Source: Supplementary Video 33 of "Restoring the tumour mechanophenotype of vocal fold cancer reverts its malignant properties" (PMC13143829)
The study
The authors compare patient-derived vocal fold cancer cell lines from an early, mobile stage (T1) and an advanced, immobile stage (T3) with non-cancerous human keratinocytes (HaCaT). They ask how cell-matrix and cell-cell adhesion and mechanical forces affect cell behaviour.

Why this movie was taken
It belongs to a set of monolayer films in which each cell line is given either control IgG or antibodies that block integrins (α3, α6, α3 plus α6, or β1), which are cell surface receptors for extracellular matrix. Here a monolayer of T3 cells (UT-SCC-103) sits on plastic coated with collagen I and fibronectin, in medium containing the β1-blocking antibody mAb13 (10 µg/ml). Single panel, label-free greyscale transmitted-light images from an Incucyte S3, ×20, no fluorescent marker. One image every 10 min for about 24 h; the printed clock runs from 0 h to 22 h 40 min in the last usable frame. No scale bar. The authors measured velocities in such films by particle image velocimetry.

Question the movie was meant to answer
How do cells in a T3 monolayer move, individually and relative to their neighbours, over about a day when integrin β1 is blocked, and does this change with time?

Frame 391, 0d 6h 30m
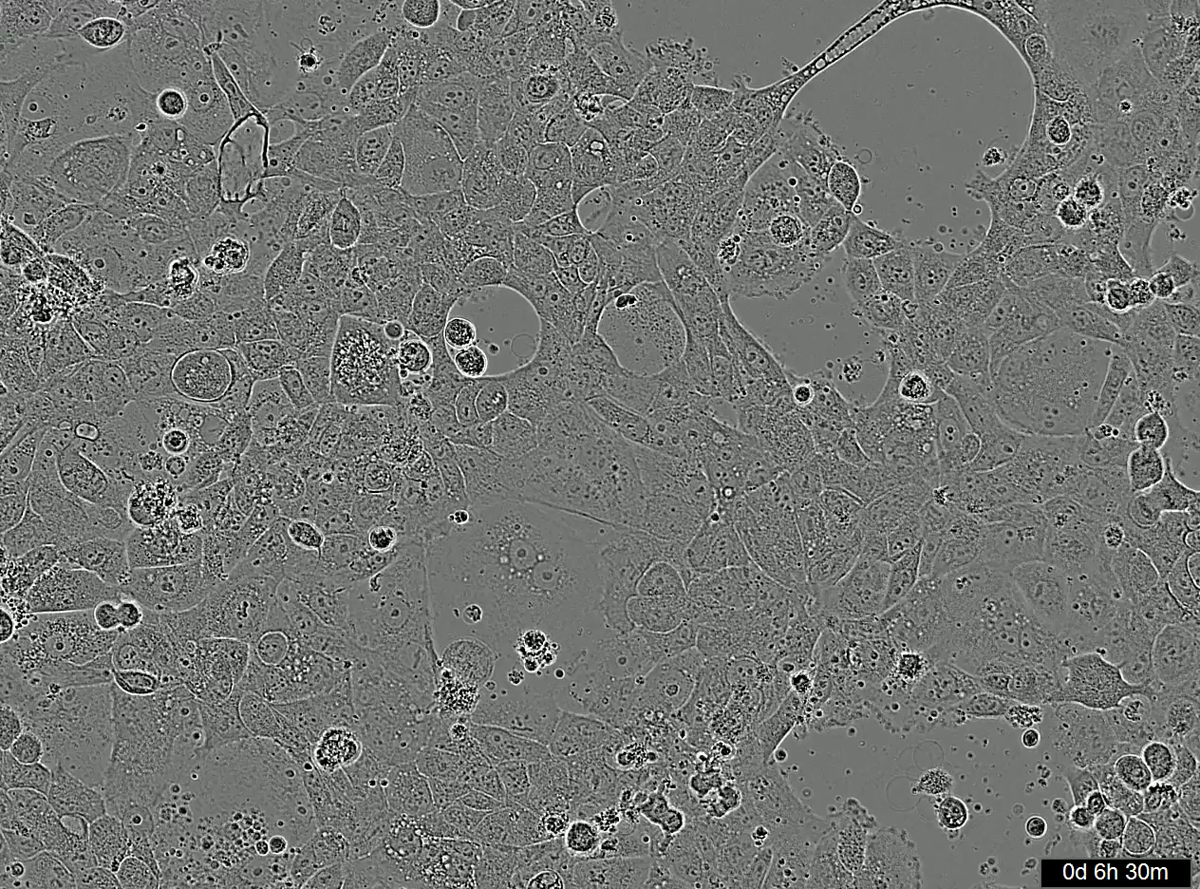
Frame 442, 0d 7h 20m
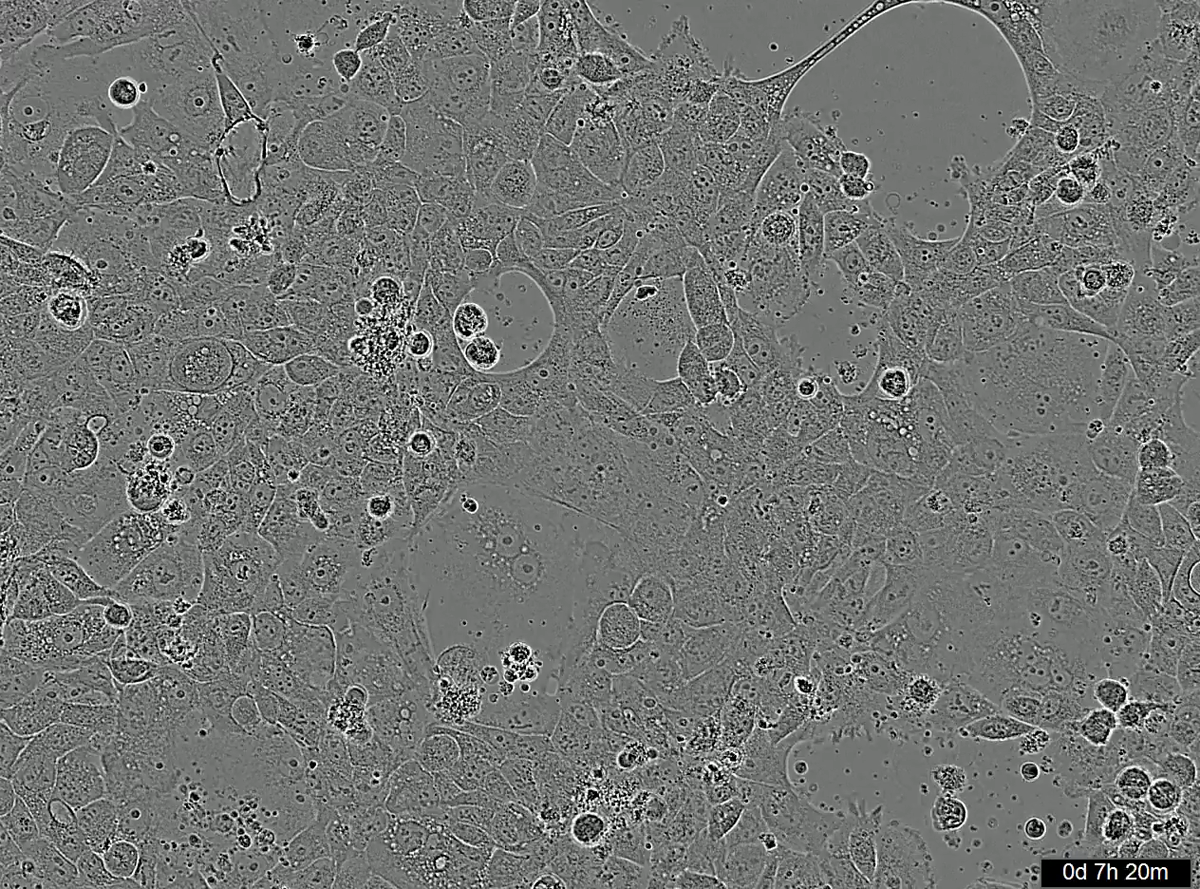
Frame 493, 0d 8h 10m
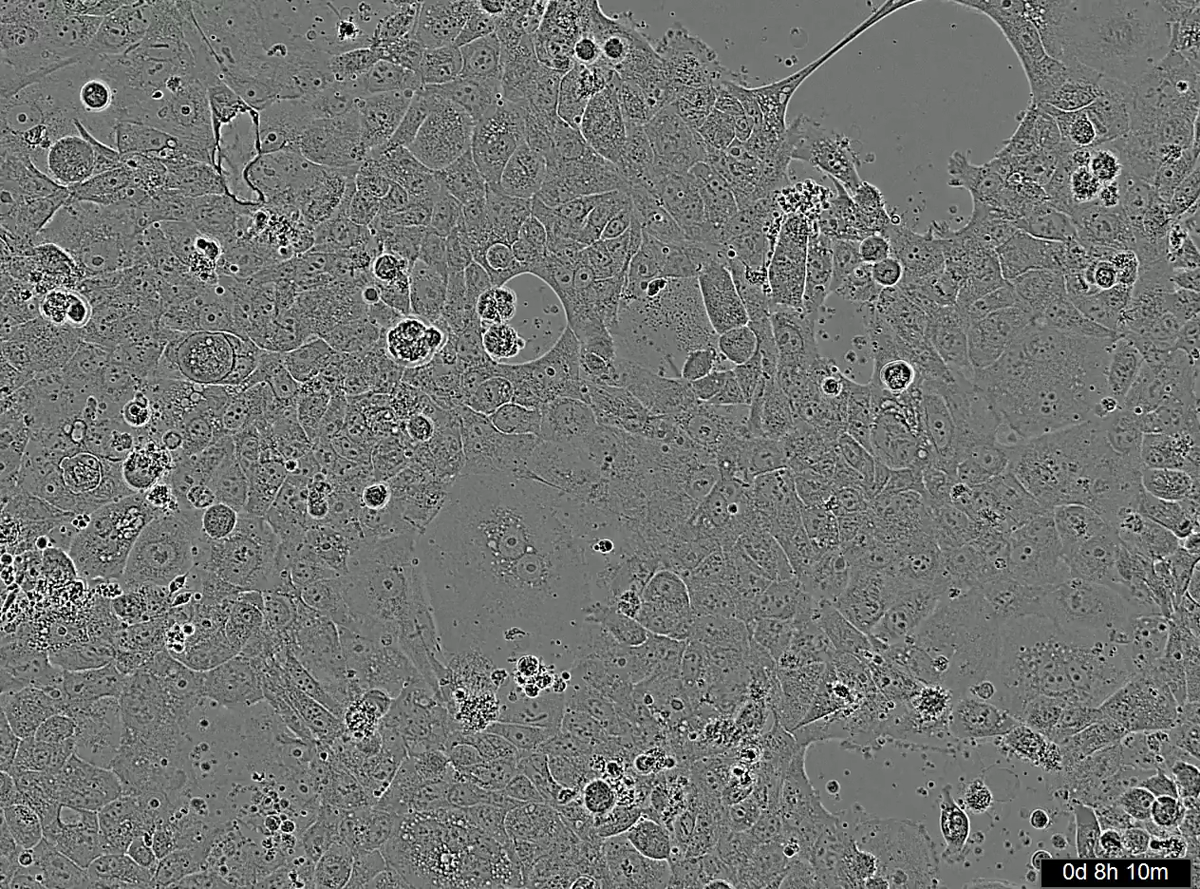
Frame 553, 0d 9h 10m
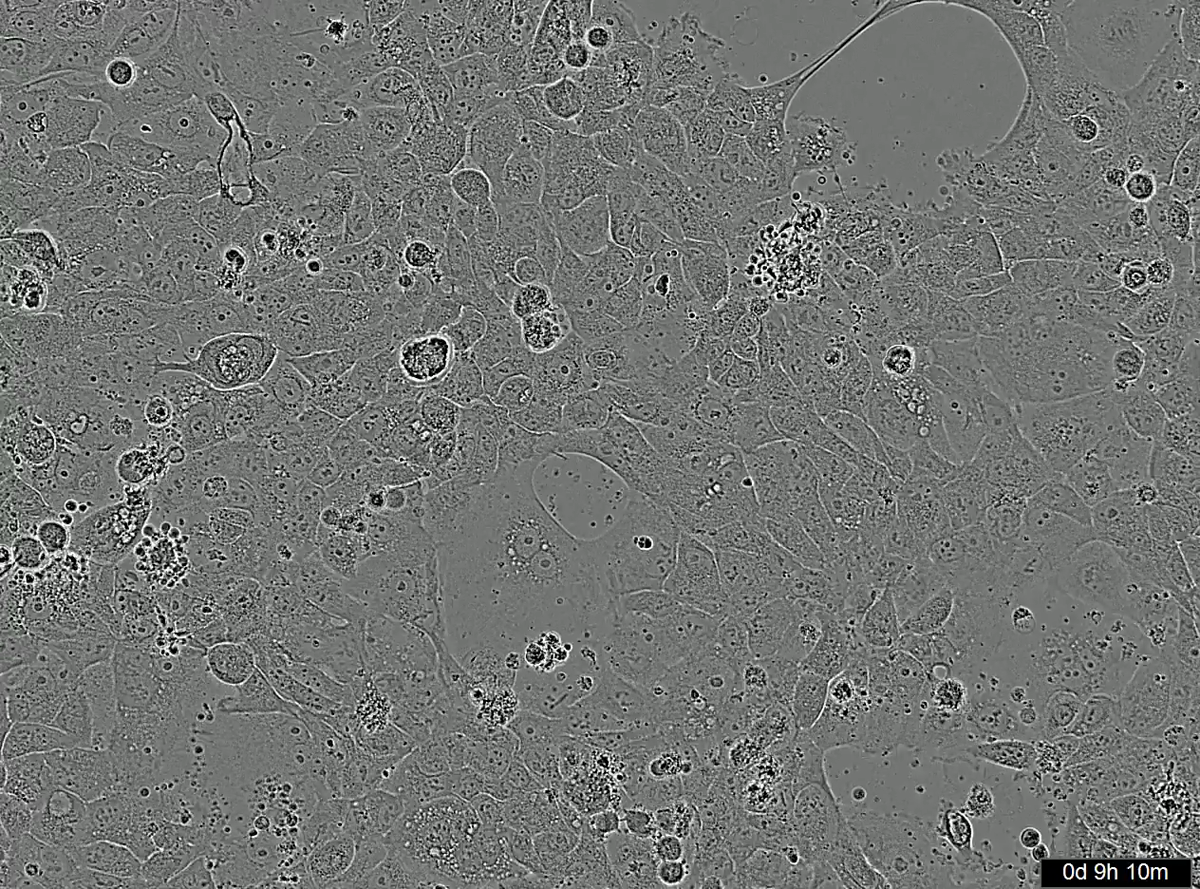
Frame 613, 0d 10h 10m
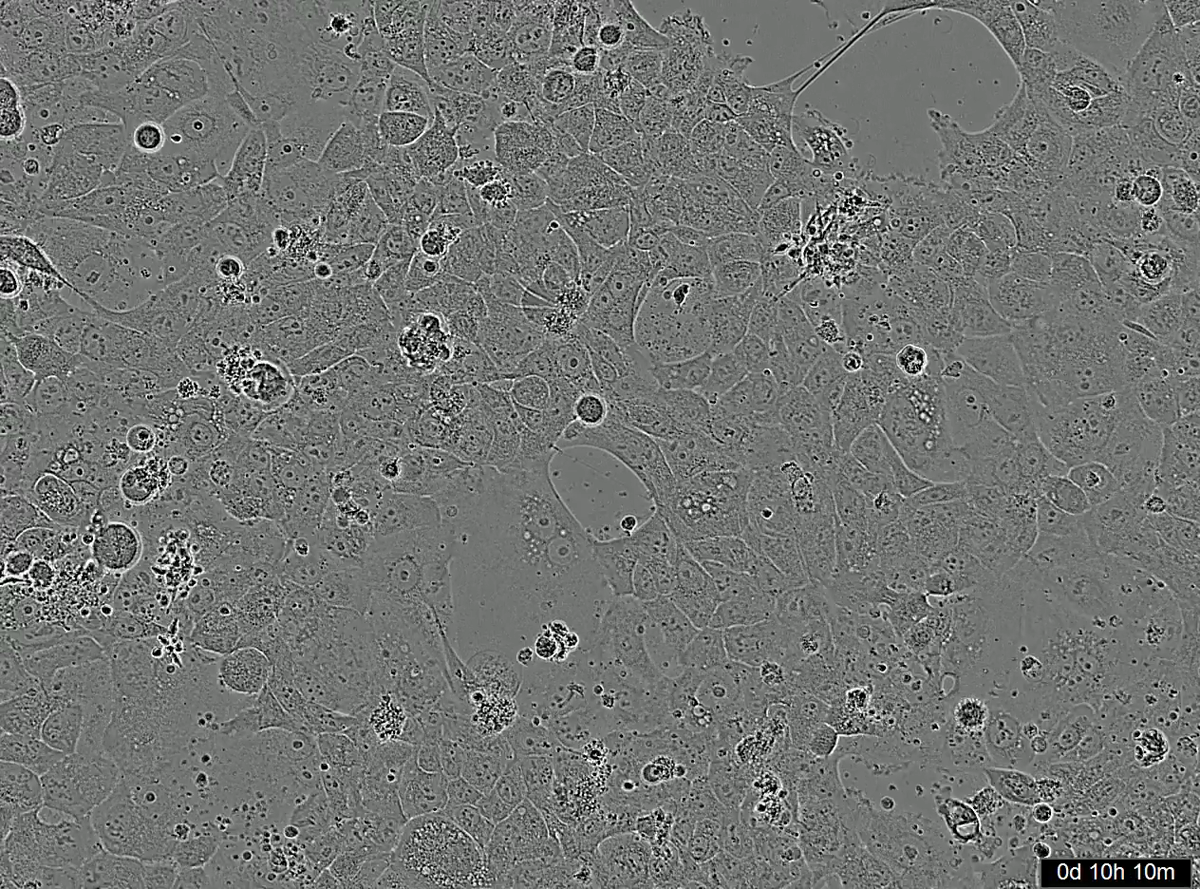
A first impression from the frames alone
Two pieces of surface debris act as tracers: the upper sheet travels far while the binucleate giant's area stays almost in place. Frames: the dark fleck lies inside the clear thin area and moves with it, travelling roughly a quarter of the field width to the right between about 6 h and the end. The cluster of round bodies over or beside the binucleate giant stays within a few percent of the field width sideways from about 9 h on and shifts modestly upward late. A plate shift near 12 h moves both and cannot explain the difference. Inference: the fleck is carried by a cell, which strengthens the reading of the thin area as a very flat cell rather than bare plastic. The giant may be a pinning site about which the coupled layer shears, which would explain why neighbours peel away from it.

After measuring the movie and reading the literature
Giant cell lags flowing sheet but isn't anchored
In one film of a cancer cell sheet, a fleck riding with one very flat cell travels about a quarter of the picture width, while one giant two-nucleus cell lags its neighbours sideways yet still moves about 140 pixels, so it is slow but not shown to anchor the sheet.

What could not be tested comes first. Pinning needs force data, more than one giant and a fixed mark on the plastic; none was available. All cell-level claims rest on one fleck, one cluster and one giant in one film.

The contrast between the two pieces of debris is real. The fleck travels about 293 px, mostly to the right, between 6.7 h and the end, beside the granular perinuclear zone of a clear area from about 7.7 h. That supports a very flat cell carrying it. The cluster stays within 55 px sideways and rises about 78 px.

The cluster does not report the giant, however. Its nuclei move 126 and 154 px, mostly upward, while their distance to the cluster grows. "Almost in place" is wrong for the giant.

It is nevertheless slow along the stream. In both long windows the nuclei trail neighbours at 50-220 px by about 52-76 px in x, at the 3rd-8th percentile for sideways deviation and the 82nd-91st for total deviation. They lag in 7 of 10 short windows, 6 of 7 from 11.2 h. This favours drag. Against pinning: vertically they match or exceed neighbours, and the gap beside the giant opened at about 9 h while the nuclei kept pace (+18.5 against +17 px).

Position explains only part of the lag. The flow is slow at lower left, and the far left moves no more than the giant, but from 11.2 h the nuclei move less in x than even the lower left. The fleck's flat cell ranks 93rd then 66th percentile among tracked features, and from 21st to 92nd in short windows, so flat cells are not all slow, on a count of one.

The plate step at 11:50-12:00 appears in all three other wells opened. It is small and cannot make the contrast. Both other T3 wells also drifted right afterwards, more slowly, so some shared slow drift remains possible; it would change absolute distances only.

The paper plots this kind of uneven, later aligned T3 motion, and a bump in total velocity near 13 h that the plate step may explain (inference). It was not found to discuss giants. Slow giant cancer cells are known (PMC6085392).

Verdict: tracer contrast seen; flat-cell reading supported; giant slow but moving; pinning and cause untested. What is left as new is one lagging giant.

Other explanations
1) Giant as pinning site about which the layer shears, explaining peeling. For: dx lag at the 3rd-8th percentile, 6 of 7 windows from frame 679. Against: it moves about 140 px; follows or exceeds neighbours upward; the gap beside it opens at about frames 538-568, when the nuclei were keeping pace (+18.5 against +17 in the window from frame 499). Traction untested. About 15%.
2) Plate or stage drift makes the contrast. Against: it shifts both objects equally; the common step is only about 6-14 px in x. About 3%. It does inflate raw displacements.
3) Fleck is loose debris sliding on plastic. Against: stays beside one perinuclear zone for over 15 h. For: it was at the rim at first. About 3%.
4) Cluster loosely attached, reporting little. For: separates from the nuclei and changes orientation. Compatible with the main explanation, about 50%.
5) Nuclei lag inside a cell whose body moves with the sheet. Not tested; about 15%.

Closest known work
Nearest opened: PMC6085392 (matching passages): polyploid giant MDA-MB-231 cells migrate more slowly (non-giants about 57% faster at short lags) but more persistently. Same: large cells slower. Different: breast cancer cells tracked without integrin block, not as lag behind neighbours in a flowing sheet.
PMC13143829 (opened): uneven, partly flocking motion of T3 monolayers including anti-beta1; no giant-cell analysis found.
PMC7075903, PMC11023523, PMC6131553: search abstracts only, not opened; velocity correlations and long-range coordinated motion in confluent sheets.
Left as new: one binucleate giant lagging its neighbours sideways in one T3 anti-beta1 sheet.

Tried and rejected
Fixed marks: gap specks not traceable, the line in the gap follows the gap edge, needles move with the sheet. First automatic cluster track slipped onto neighbouring debris; replaced by anchors. First PIV run gave no output. PIV advection matched nuc1 (+103, -121 against +86, -128) but underestimated the fleck, and overestimated the cluster in x (+78). The affine fit of the 12 h step shows an x gradient as well as translation, so plate shift is superposed on tissue flow. Withdrawn after rechecking: that the fleck's cell is consistently among the fastest; that the later flow is wholly well-specific; that lower-left cells all move equally little.

